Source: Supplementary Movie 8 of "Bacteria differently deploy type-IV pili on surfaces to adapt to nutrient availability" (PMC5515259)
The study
The authors track single Pseudomonas aeruginosa cells moving on surfaces with type-IV pili, sort them into motility types, and ask how motility relates to where FimX, a protein required for pilus assembly, sits in the cell.

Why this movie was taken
It is an example of one motility type, with FimX imaged in a single live cell on glass. The strain is probably the fimX deletion mutant carrying an RFP-FimX fusion (pDimer2-FimX); the supplement does not name it for this movie. Top left: bright-field (grey) overlaid with RFP-FimX fluorescence (red), from spinning-disk confocal microscopy. The yellow line is a trajectory, probably of the leading pole as in the paper's figures. Top right: symmetry parameter beta = (I lead - I trail)/(I lead + I trail), from the fluorescence at the two poles; 0 means equal, magnitude 1 means all at one pole. Bottom left: FimX fluorescence intensity. Graph axes are in seconds and span about 840 s over 85 frames, so roughly 10 s per frame (inferred). No scale bar.

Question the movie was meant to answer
How is FimX distributed between the poles over time, and how does the cell behave meanwhile?

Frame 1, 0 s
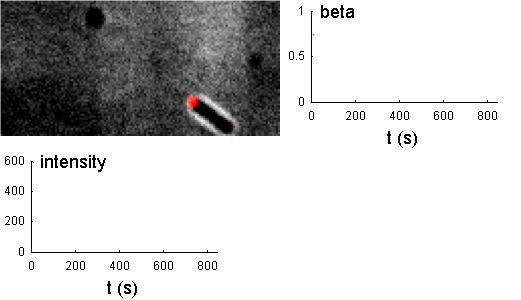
This *Pseudomonas aeruginosa* cell starts out strongly polarized: RFP-FimX forms one bright cluster at one pole, with only a faint trace at the other and little along the cell body. The bacterium moves over glass with type-IV pili, thin filaments at its poles that extend, stick and retract, hauling the body along. From other work, the ATPase PilB polymerizes pilin into the filament, and PilT drives the depolymerization that supplies the pulling force. FimX binds cyclic-di-GMP through its degenerate EAL domain and also binds PilB, so a FimX-rich pole is probably one equipped to assemble pili. Pili are not labelled here, so their activity has to be inferred from movement.

The rod lies with its long axis along the glass, a posture suited to crawling, in which a pull from one pole would drag the cell lengthwise. Whether it is moving, and which pole leads, cannot be known from one image; no trajectory or beta value has been drawn yet. If FimX marks the working pole, the cell should advance with the bright pole in front and beta should stay positive. Relocation of FimX, or movement with the dim pole ahead, would argue for a looser link.

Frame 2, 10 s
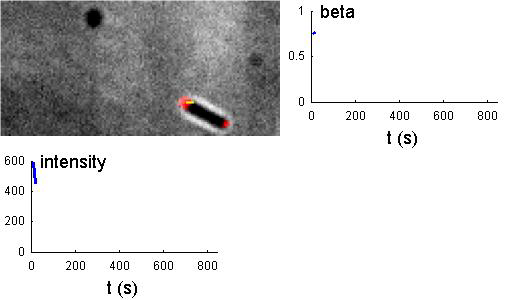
The cell has begun to crawl with its FimX-rich pole in front. Both poles shifted the same way, the front by roughly a sixth of a body length and the rear slightly less, so the whole rod was displaced. The front pole moved about 40° off the long axis while the rear slid along it, swivelling the body by about 10°, as expected if a pilus anchored obliquely ahead retracted and towed that end. From other work, single pili retract at roughly 0.2 to 0.8 µm/s [PMC11868832, PMC5385500], so this small step could come from a brief pull followed by a pause, though 10 s sampling cannot resolve it.

FimX stays polarized while the cell moves: beta is about 0.75, meaning roughly seven times more signal at the leading pole. The trailing cluster looks clearer, but beta barely changes and the background brightened too, so display scaling is likelier than FimX transfer. The measured intensity drops from nearly 600 to about 460, probably through bleaching or focus; loss of protein this quickly is less likely.

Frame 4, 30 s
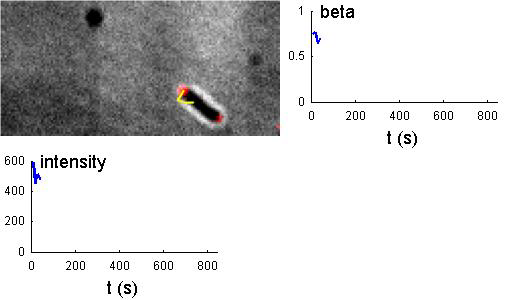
The cell first crawls on along its axis, then turns by pivoting on its trailing pole. Over the first 10 s both poles advance together by about a seventh of a body length. In the next 10 s the trailing pole stays put while the FimX-rich pole swings sideways by roughly a quarter of a body length, rotating the rod by about 13° and bending the trajectory sharply. Probably a leading-pole pilus attached off to the side retracted while the rear stuck to the glass. Another possibility is recoil after one of several opposing pili let go, a "slingshot" known from other work; sampling is too coarse to decide.

FimX keeps its polarity: beta dips to about 0.65 during the crawl and recovers to about 0.7 as the cell turns, so turning needed no pole switch. Intensity rebounds to about 510, then slips to about 480, so bleaching alone cannot explain the earlier drop; focus fluctuation is likelier.

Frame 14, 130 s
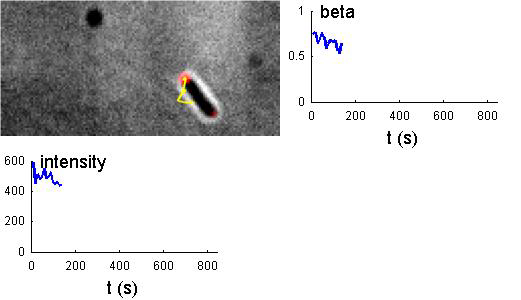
The cell moves in pauses and short steps, with its FimX-rich pole still in front. It barely shifts from 30 to 70 s, then begins to turn by 80 s, the front moving sideways by about a tenth of a body length while the rear stays put. By 90 s the front has swung on by roughly a fifth of a body length and the rear has slid forward by about half as much, nearly along the cell axis; the rod then sits almost still to 130 s. The total turn is about 14°. Unlike the pivot at 30 s, the rear holds only at first and is then dragged along, so its grip on the glass probably gave way. Probably a leading-pole pilus caught, retracted and then detached or stalled; the pauses would be searches for a new hold, or a balance of opposing pulls.

FimX remains polarized, though beta now fluctuates between about 0.75 and 0.55 (roughly seven- to threefold more at the front). It dips during pauses as well as near movement, so these changes do not track individual steps. Intensity drifts to about 440; bleaching over uncorrected background could lower beta too, so a slight shift of FimX rearward is possible but unproven.

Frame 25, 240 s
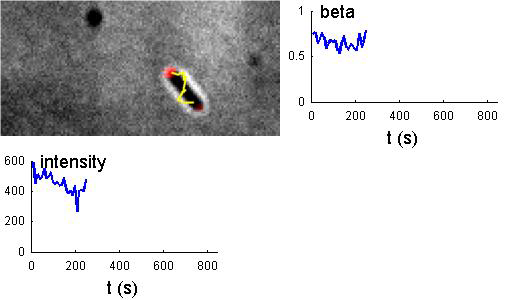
The cell sits still for about 80 s, then makes three quick moves with its FimX-rich pole in front. From 210 to 220 s both poles advance by roughly an eighth of a body length as the rod turns slightly. By 230 s the front has swung the other way by about 0.15 body length while the rear stays put, turning the rod back by about 8°, a pivot like the one at 30 s. By 240 s the whole rod has moved on obliquely by a similar distance, so the rear's grip has slipped. Probably leading-pole pili found new holds and pulled in successive directions; release of an opposing pilus could also explain the abrupt swing.

FimX stays at the leading pole. Beta rises to about 0.78 (eightfold more at the front), which argues against the sustained rearward shift considered at 130 s. It also peaked during the pause, so stronger polarity does not predict each step. Intensity drops briefly to about 270 with little change in beta, then recovers to about 480, so focus is likelier than protein loss.

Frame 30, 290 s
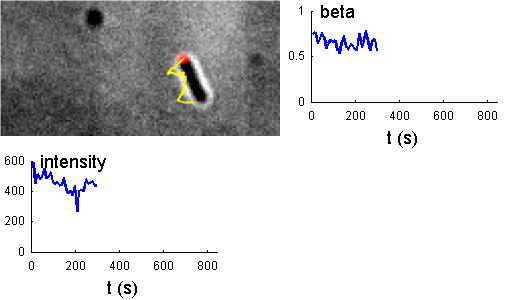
The cell sharply changes course, its FimX-rich pole hooking back from its last sideways move. It holds still for about 10 s, then by 260 s the front steps sideways by roughly 0.15 to 0.2 body length while the rear shifts the same way by about half as much, and the cell pauses again. From 270 to 290 s the front swings on by about a third of a body length while the rear barely shifts, turning the rod by about 15°, nearly all in the last 10 s. At 280 s the FimX cluster already lies off the rod's tip, toward where the front will be next, so the swing probably began between the bright-field and fluorescence exposures. This resembles the pivot at 30 s, so the rear's grip on the glass seems to come and go. Probably new leading-pole pili pulled from the other side, or a pilus holding the front there let go.

FimX keeps its polarity through the turn. Beta falls to about 0.57 (between three- and fourfold more at the front) at 260 and 290 s, both after movement, but stays near 0.68 as the swing begins at 280 s, so coupling to individual steps remains unconvincing. Intensity changes little, at about 440.

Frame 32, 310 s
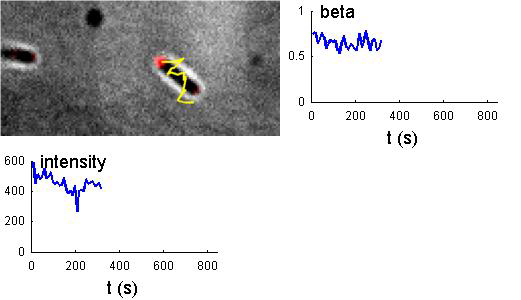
The cell reverses its last sideways swing and makes its largest turn so far, about 25° in 20 s, with the FimX-rich pole still leading. It first pivots: by 300 s the front has moved sideways by roughly a quarter of a body length while the rear barely shifts. By 310 s the front has moved a little farther again and the rear has slid forward by about a quarter of a body length, mostly along the cell axis. Probably one or more leading-pole pili pulled obliquely until the rear's grip gave way; release of a pilus on the opposite side could have started the swing.

FimX stays at the front as beta climbs from about 0.57 to 0.68 (roughly five times more signal there), within its earlier range, so turning again needs no pole switch. Intensity slips to about 420.

A second cell enters by 310 s, showing only weak polar FimX. The turn began before it appeared and the cells do not touch, so contact did not cause it.

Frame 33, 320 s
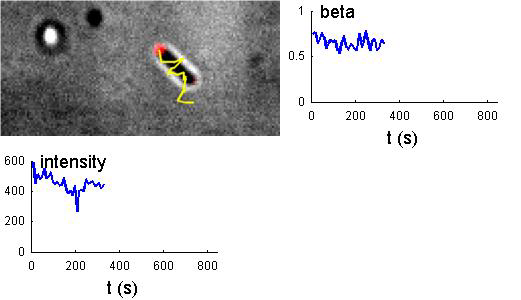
The cell shifts obliquely as a whole, with its FimX-rich pole still in front and only modest turning. The front moves about a quarter of a body length, roughly 50° off the long axis; the rear moves about a fifth in the same general direction but closer to the axis, about 25° off it, and the rod rotates about 7°. The earlier pivots needed a rear grip, so here the rear has probably come loose. A pull at the front alone should swing the rod or drag the rear along its axis, yet the rear also moves sideways, so a second force at the rear is plausible: a few trailing-pole pili, or recoil as a rear attachment let go. Fluid flow is another possibility. The stationary dark spot argues against stage drift only if it lies on the glass.

FimX stays concentrated at the front: beta is about 0.65 (nearly fivefold), and intensity recovers to about 440, both within earlier fluctuation.

The second rod is gone; a bright, dark-ringed spot nearby is probably that cell tipped upright or lifted out of focus, though it could be a different cell. It touches nothing.

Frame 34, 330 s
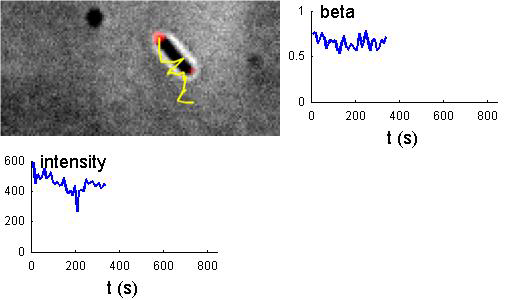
The cell repeats its oblique glide, with its FimX-rich pole still in front. The front moves a bit over a fifth of a body length at 40 to 50° to the long axis; the rear covers about a sixth, again nearer the axis, and the rod turns about 5° in the same sense as before. Neither end acts as a pivot, and this persistence makes a one-off recoil a less complete explanation. Sustained oblique pulling at the front accounts for the larger sideways movement there; the smaller sideways movement at the rear leaves room for a weak force at that end, perhaps from a few trailing-pole pili. Flow pushing a loosely held cell also remains possible. Stationary spots argue against stage drift only if they lie on the glass rather than in the optics.

FimX stays concentrated at the leading pole. The trailing cluster looks clearer, but beta rises to about 0.71 (nearly sixfold more at the front) and intensity holds near 440, so there is no measured rearward transfer.

The neighbouring bright spot has vanished, consistent with a loosely attached or floating cell leaving the field or focus.

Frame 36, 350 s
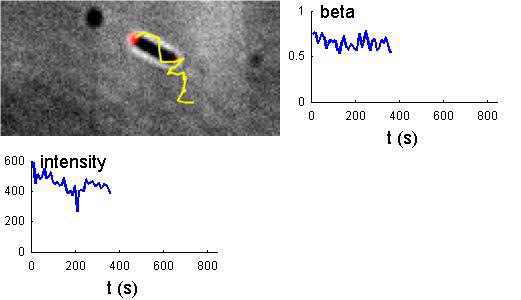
The cell resumes front-led crawling, then pivots, with its FimX-rich pole leading throughout. By 340 s both poles have advanced about a third of a body length. The rear slides forward almost exactly along the cell axis while the front veers off it, turning the rod by about 9°, as expected if a leading-pole pilus pulled obliquely and towed a loosely held rear. By 350 s the rear has almost stopped and the front swings sideways by about a fifth of a body length, adding roughly 12° in the same direction. Probably the rear stuck again while another front pilus pulled, or an opposing one let go. This change of course argues against steady flow, and neither step requires pulling from the rear.

FimX remains polarized, but beta falls from 0.71 to 0.55 (about sixfold to between three- and fourfold more at the front), near its lowest so far. Intensity also drops, to about 390, so a leading pole slightly out of focus could explain both; some FimX dispersal is possible but unproven.

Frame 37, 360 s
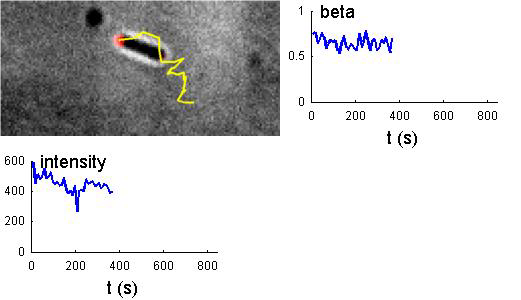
The cell crawls forward again with its FimX-rich pole in front. That pole advances by a little over a third of a body length, about 30° off the cell's axis, while the rear slides forward by about a quarter, nearly along the axis. The rod turns another 9° or so, the third turn in a row in the same sense. The rear held at 350 s, so its grip has probably given way again, letting one or more leading-pole pili tow the whole body toward an oblique anchor. Successive pili pulling from the same side could explain the steady turning, and no force at the rear is needed.

FimX polarity rebounds: beta rises from 0.55 to about 0.7 (between five- and sixfold more at the front) as the trailing cluster fades. Intensity stays near 390, which weakens the idea that a defocused leading pole caused both drops at 350 s. A brief change in trailing-pole signal or measurement noise is likelier, and lasting FimX dispersal is not supported.

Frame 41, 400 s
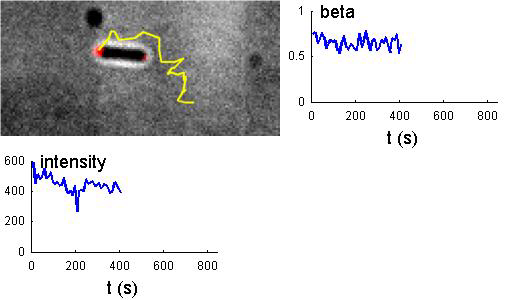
The cell zigzags: its FimX-rich pole veers one way, then swings back the other, and leads throughout. By 370 s that pole moves about a quarter of a body length, as much forward as sideways, breaking the run of same-sense turns by rotating the rod by 5 to 10° the opposite way. The rod slides slightly along its axis to 380 s, then the front starts back while the rear barely moves. In the last 10 s the front advances obliquely by over a third of a body length and drags the rear about a third as far, bringing the return turn to about 20°. Probably leading-pole pili anchored on opposite sides take turns winning, or one lets go and the other pulls; the rear's grip then yields.

FimX stays polarized. Beta peaks near 0.75 (sevenfold) during the slow slide, falls to about 0.54 as the return swing begins, and recovers to 0.63 during the largest step, so instantaneous polarity still does not predict step size. Intensity rebounds to about 455, then slips to 390, again more like focus than protein loss.

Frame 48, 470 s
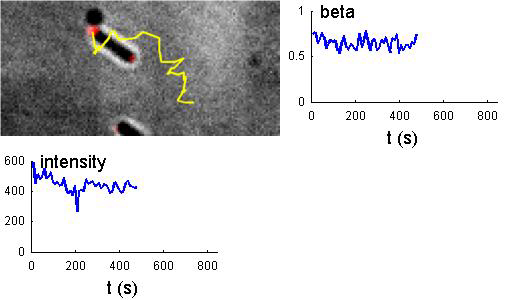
The cell rests for about 50 s, then swings its FimX-rich pole sharply toward the round body beside it. It only wobbles by a few degrees until 450 s, when the front starts sideways. By 460 s the rod has turned about 10° with the rear almost fixed. The front then moves another 0.3 body length while the rear slides forward by about 0.1, for a total turn near 30°. Probably a leading-pole pilus caught the glass or the body itself and retracted, and the rear first acted as a pivot, then partly slipped. Release of an opposing pilus could also explain the sudden start. The pole ends up against the body, whose identity is unclear.

FimX polarity is unremarkable during the rest (beta about 0.57-0.65), then climbs to about 0.74, between six- and sevenfold more at the front, during the largest swing. That is still one coincidence among many mismatches. Intensity recovers to about 470 and settles near 420.

A second rod with weak polar FimX enters, too far away to have touched this cell.

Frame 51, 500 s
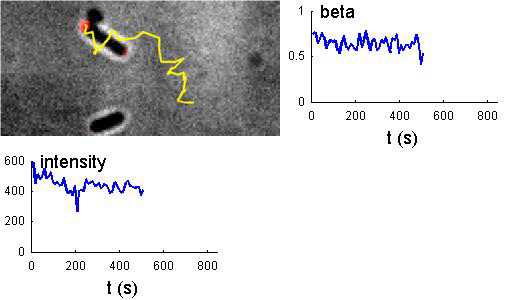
The cell works its way alongside the stationary round body, with its FimX-rich pole still leading. By 480 s both poles move about 0.15 to 0.2 body length, the front swinging away from the body as the rod turns roughly 9°. By 490 s the front swings back by a similar distance while the rear barely shifts, bringing the rod's flank up to the body, and the cell then rests. Probably leading-pole pili on opposite sides won in turn. Steric deflection could contribute if the body is a solid obstacle in the cell's plane, but the body does not move or change, so it is either firmly held or not on the glass at all.

FimX polarity weakens to its lowest so far: beta falls from 0.74 through about 0.63 to 0.41 (a bit over twofold) at 490 s, then recovers to about 0.53. Intensity dips to about 375 and returns to 400. A partly defocused front could explain this; brief FimX redistribution is possible, but the poles have not switched.

The second rod appears upright, then flat, probably one loosely held cell tumbling.

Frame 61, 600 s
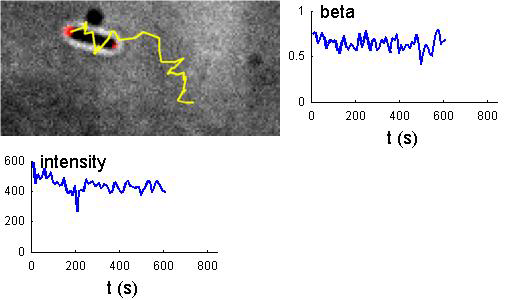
The cell pivots back and forth beside the round body, then moves off, with its FimX-rich pole still leading. It rests until about 530 s. With the rear nearly fixed, the front then drifts away from the body (about 10° by 550 s) and swings back slightly farther by 580 s, when the FimX cluster and the end of the rod overlap the body's outline. By 600 s the front has moved about 0.4 body length away, and the rear has slid about 0.25, turning the rod by 20 to 25°. Probably opposing leading-pole pili alternated until one side detached and the rear's grip yielded. The overlap means the body is not a simple wall in the cell's path: it may be low enough to climb, or lie in another plane. Any obstruction was temporary at most.

FimX recovers its polarity: beta falls to about 0.5 (threefold) at 540 s, peaks near 0.8 (ninefold, the highest so far) at 570 s during the return swing, and ends near 0.68. That peak came beside the body, weakening the idea that proximity defocused the front at 490 s. Intensity cycles between about 400 and 470 without sustained loss.

The second rod appears upright, then vanishes, again consistent with loose attachment.

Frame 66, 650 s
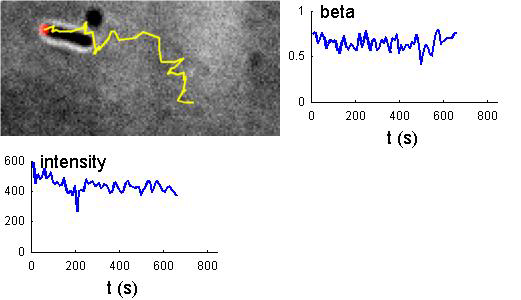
The cell crawls past the round body in a mostly straight, stepwise run, with its FimX-rich pole in front. Both poles advance by about half a body length in total, largely along the cell axis, and the rear slides along without acting as a fixed pivot. The first 30 s bring shrinking forward steps. By 640 s the front swings sideways by roughly 0.15 body length, turning the rod a few degrees, and by 650 s the cell steps forward by about a fifth of a body length and turns back. Probably leading-pole pili found holds mostly ahead, with one brief oblique pull, while the rear gripped weakly. The front is now well beyond the stationary body and still wanders sideways, so an obstacle is not needed for that.

FimX polarity strengthens, with beta climbing from about 0.68 to 0.76 (fivefold to sevenfold) as the trailing cluster fades. This rise accompanies persistent forward crawling, but lies within the earlier range. Intensity reaches about 430, then falls to 375, so fading trailing signal from focus or bleaching is likelier than new FimX arriving at the front.

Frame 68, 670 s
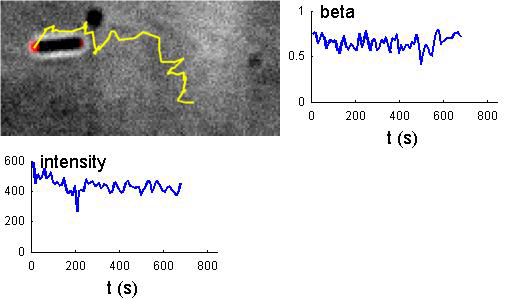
The cell pauses for about 10 s, then makes one abrupt turn with its FimX-rich pole leading. It barely moves to 660 s. By 670 s the front has swung mostly sideways by roughly 0.4 body length, while the rear has slid forward by about 0.2, nearly along the old axis, turning the rod about 20°. Probably a leading-pole pilus attached to the side retracted and towed a loosely held rear. Release of a pilus on the opposite side fits the sudden start equally well. The front is well clear of the round body, so such turns do not need an obstacle.

FimX keeps its polarity: beta barely falls, from about 0.75 to 0.72 (roughly seven- to sixfold more at the front), so the turn needed no pole switch. The trailing cluster is clear again and intensity rebounds from about 375 to 450. That recovery favours focus over bleaching for the fading at 650 s, and gives no sign of FimX moving rearward.

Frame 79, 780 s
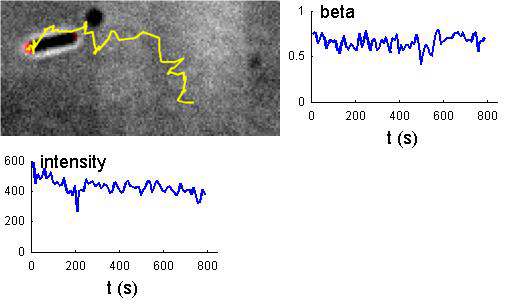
The cell swivels repeatedly but hardly advances, netting only about a tenth of a body length in 110 s with its FimX-rich pole in front. That pole swings sideways by 690 s (about 10°), back by roughly a quarter of a body length by 710 s (nearly 20°), then returns about 10° by 720 s with the rear almost still. After a short forward slide to 740 s, the rod turns about 7° by 750 s and then only wobbles by about 5°. Probably opposing leading-pole pili take turns winning, spending their pulls on turning. In several swings the rear moves oppositely, so the pivot lies within the body; adhesion there, or Brownian swivelling of a loosely held cell, could contribute.

FimX stays polarized: beta peaks near 0.75 at 740 s, dips to about 0.56 at 750 s (between three- and fourfold more at the front) and recovers to about 0.7. Intensity falls to about 330 near the dip and rebounds to about 380, so transient defocus is likelier than FimX leaving the pole. Stalled progress therefore needs no loss of polarity.

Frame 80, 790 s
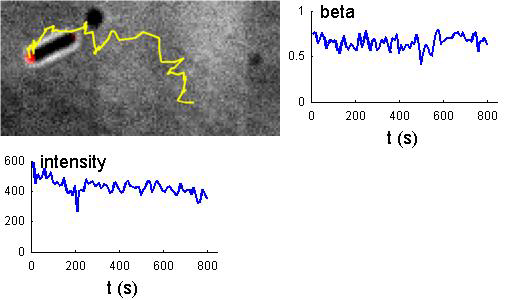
The cell breaks its rest with a quick pivot, its FimX-rich pole sweeping sideways by roughly a fifth of a body length while the rear hardly moves. The rod turns about 11° within 10 s and gains almost no ground along its axis. Probably a leading-pole pilus anchored off to that side retracted while the rear stayed stuck to the glass, as at 30 s; release of a pilus on the opposite side would look the same. With the pivot now near the trailing pole rather than within the body, free Brownian swivelling about the cell's middle explains this swing less well, although thermal motion around a stuck rear remains possible.

FimX stays concentrated at the leading pole, with beta easing from about 0.7 to 0.63 (between four- and fivefold more at the front), well within its earlier range. Intensity slips from about 380 to 355, near the recent low, so focus or gradual bleaching is likelier than relocation. This turn again needed no pole switch.

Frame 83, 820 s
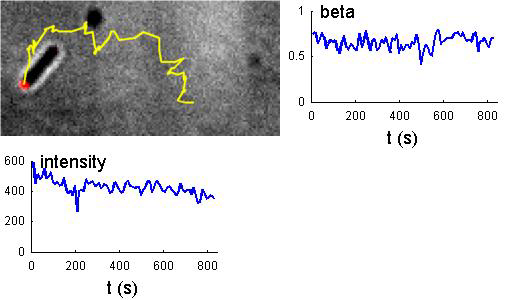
The cell breaks out of its stall and crawls off in a new direction, towed by its FimX-rich pole. It hardly moves until 800 s, turning about 5°. Then the front advances roughly a quarter of a body length in each of the next two 10 s intervals, about 40° off the cell axis. The rear follows by about a fifth each time, almost exactly along the axis, and the rod turns about 23° in all. A rear that simply tracks the body's own line fits a pull at the front alone, with the rear's grip having given way. Two similar steps in nearly the same direction suggest sustained or successive pilus retractions toward one side; a single recoil, or random swivelling, explains them less well.

FimX stays polarized: beta dips to about 0.6 (fourfold) before the run and rises to about 0.7 (nearly sixfold) during it, within its usual range. Intensity stays near 360, so there is no sign of FimX loss. Through 820 s of stalls and turns, the poles have not switched.

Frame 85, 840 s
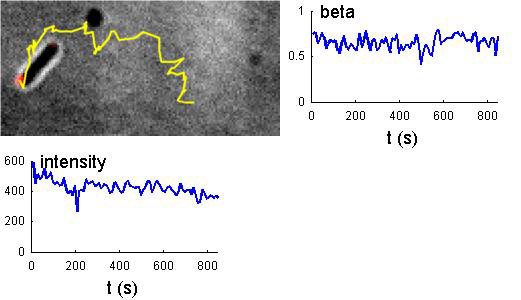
The cell's new run ends almost at once. By 830 s the FimX-rich front has advanced by less than a tenth of a body length, and by 840 s the whole rod has slipped back, as much backward as sideways, by roughly a tenth of a body length with little turning. Both poles move together, so the rear was not anchored. The backward part fits a leading-pole pilus that had been towing the cell letting go, so that the body recoiled toward other attachments; a side-directed pull helped by a weak rear force is also possible. The FimX cluster appears beside the rod's tip, probably because the cell was still moving between the bright-field and fluorescence exposures, as at 280 s, rather than FimX leaving the pole.

Beta drops to about 0.5 (threefold) at 830 s as the trailing cluster clears, then rebounds to about 0.7. Intensity holds near 360, so a lasting transfer is unlikely. Across 840 s FimX polarity fluctuates but never reverses, and the FimX-rich pole remains the leading end. That fits FimX marking the pole that works the pili, but one cell cannot show cause.

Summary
This *Pseudomonas aeruginosa* cell crawled with one pole persistently in front, and RFP-FimX stayed concentrated at that pole. The authors class it as a bipolar-attached crawling cell. From other work, FimX binds PilB and promotes pilus assembly, and PilT powers retraction [PMC5595344]. Pili were not labelled, so their pulls are inferred.

Over 840 s the leading pole travelled about three and a half body lengths net, along a path roughly three times longer. Progress came in pauses, short steps and sharp turns, with no lasting reversal. Sometimes the rear held while the front swung (30, 230, 290, 790 s). At other times the rear slid behind the towed front (360, 820 s). Such alternation fits obliquely anchored leading-pole pili working against a variable rear grip.

The cell swung toward a stationary round body from 460 s, overlapped its outline at 580 s, moved away by 600 s and crawled past it by 650 s. It then swivelled with little progress until about 800 s, made a short run, and slipped slightly backward and sideways at the end.

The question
The movie answers the descriptive question clearly for this cell. FimX was asymmetric throughout: beta was mostly 0.55-0.75, with extremes of about 0.41 (490 s) and 0.8 (570 s), and never approached zero or changed sign. The same measure can report symmetry: in the paper's wiggling cell (Supplementary Movie 9) both poles carry FimX and beta ranges from about -0.15 to 0.4. The brighter pole here led through every turn and pause. Behaviour was therefore persistent, single-pole-led crawling with frequent reorientation.

The movie only partly answers how FimX relates to motility. Beta was barely higher when the leading pole stepped than when it paused (means about 0.67 and 0.64), a weak link that could not forecast individual steps. Because the poles never switched, the movie cannot show whether relocation precedes reversal, nor that FimX causes leadership.

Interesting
1. FimX stayed unipolar through pauses, for example 130-210 s. On agar-covered glass, FimX became bipolar when twitching cells paused and returned to the leading pole when they resumed [PMC5595344]. Here the pauses may be balanced pulls by working pili rather than inactivity. Confidence is moderate that polarity persisted, low for the reason. Test: label pili during pauses and compare pauses with and without bound pili.

2. The rear alternated between holding and slipping, and the rod glided obliquely at 310-330 s. The small trailing FimX pool might support occasional rear pili, which would suit a bipolar-attached cell, or adhesins might set the grip. Abrupt swings could also follow release of one pilus among several, as a tension model predicts [PMC5385500]. The behaviour is clear, its cause uncertain. Test: label pili with cysteine-maleimide dye during fast imaging, and compare adhesin mutants.

3. Beta dipped and recovered within tens of seconds, most strongly at 490 s. FimX may exchange between poles and cytoplasm, but focus, noise or movement between exposures could explain this; at 280 and 840 s the FimX cluster was visibly offset from the rod's tip. Confidence is low. Test: simultaneous two-channel z-stacks with a reference fluorophore, FRAP, and FimX mutants defective in cyclic-di-GMP or PilB binding.

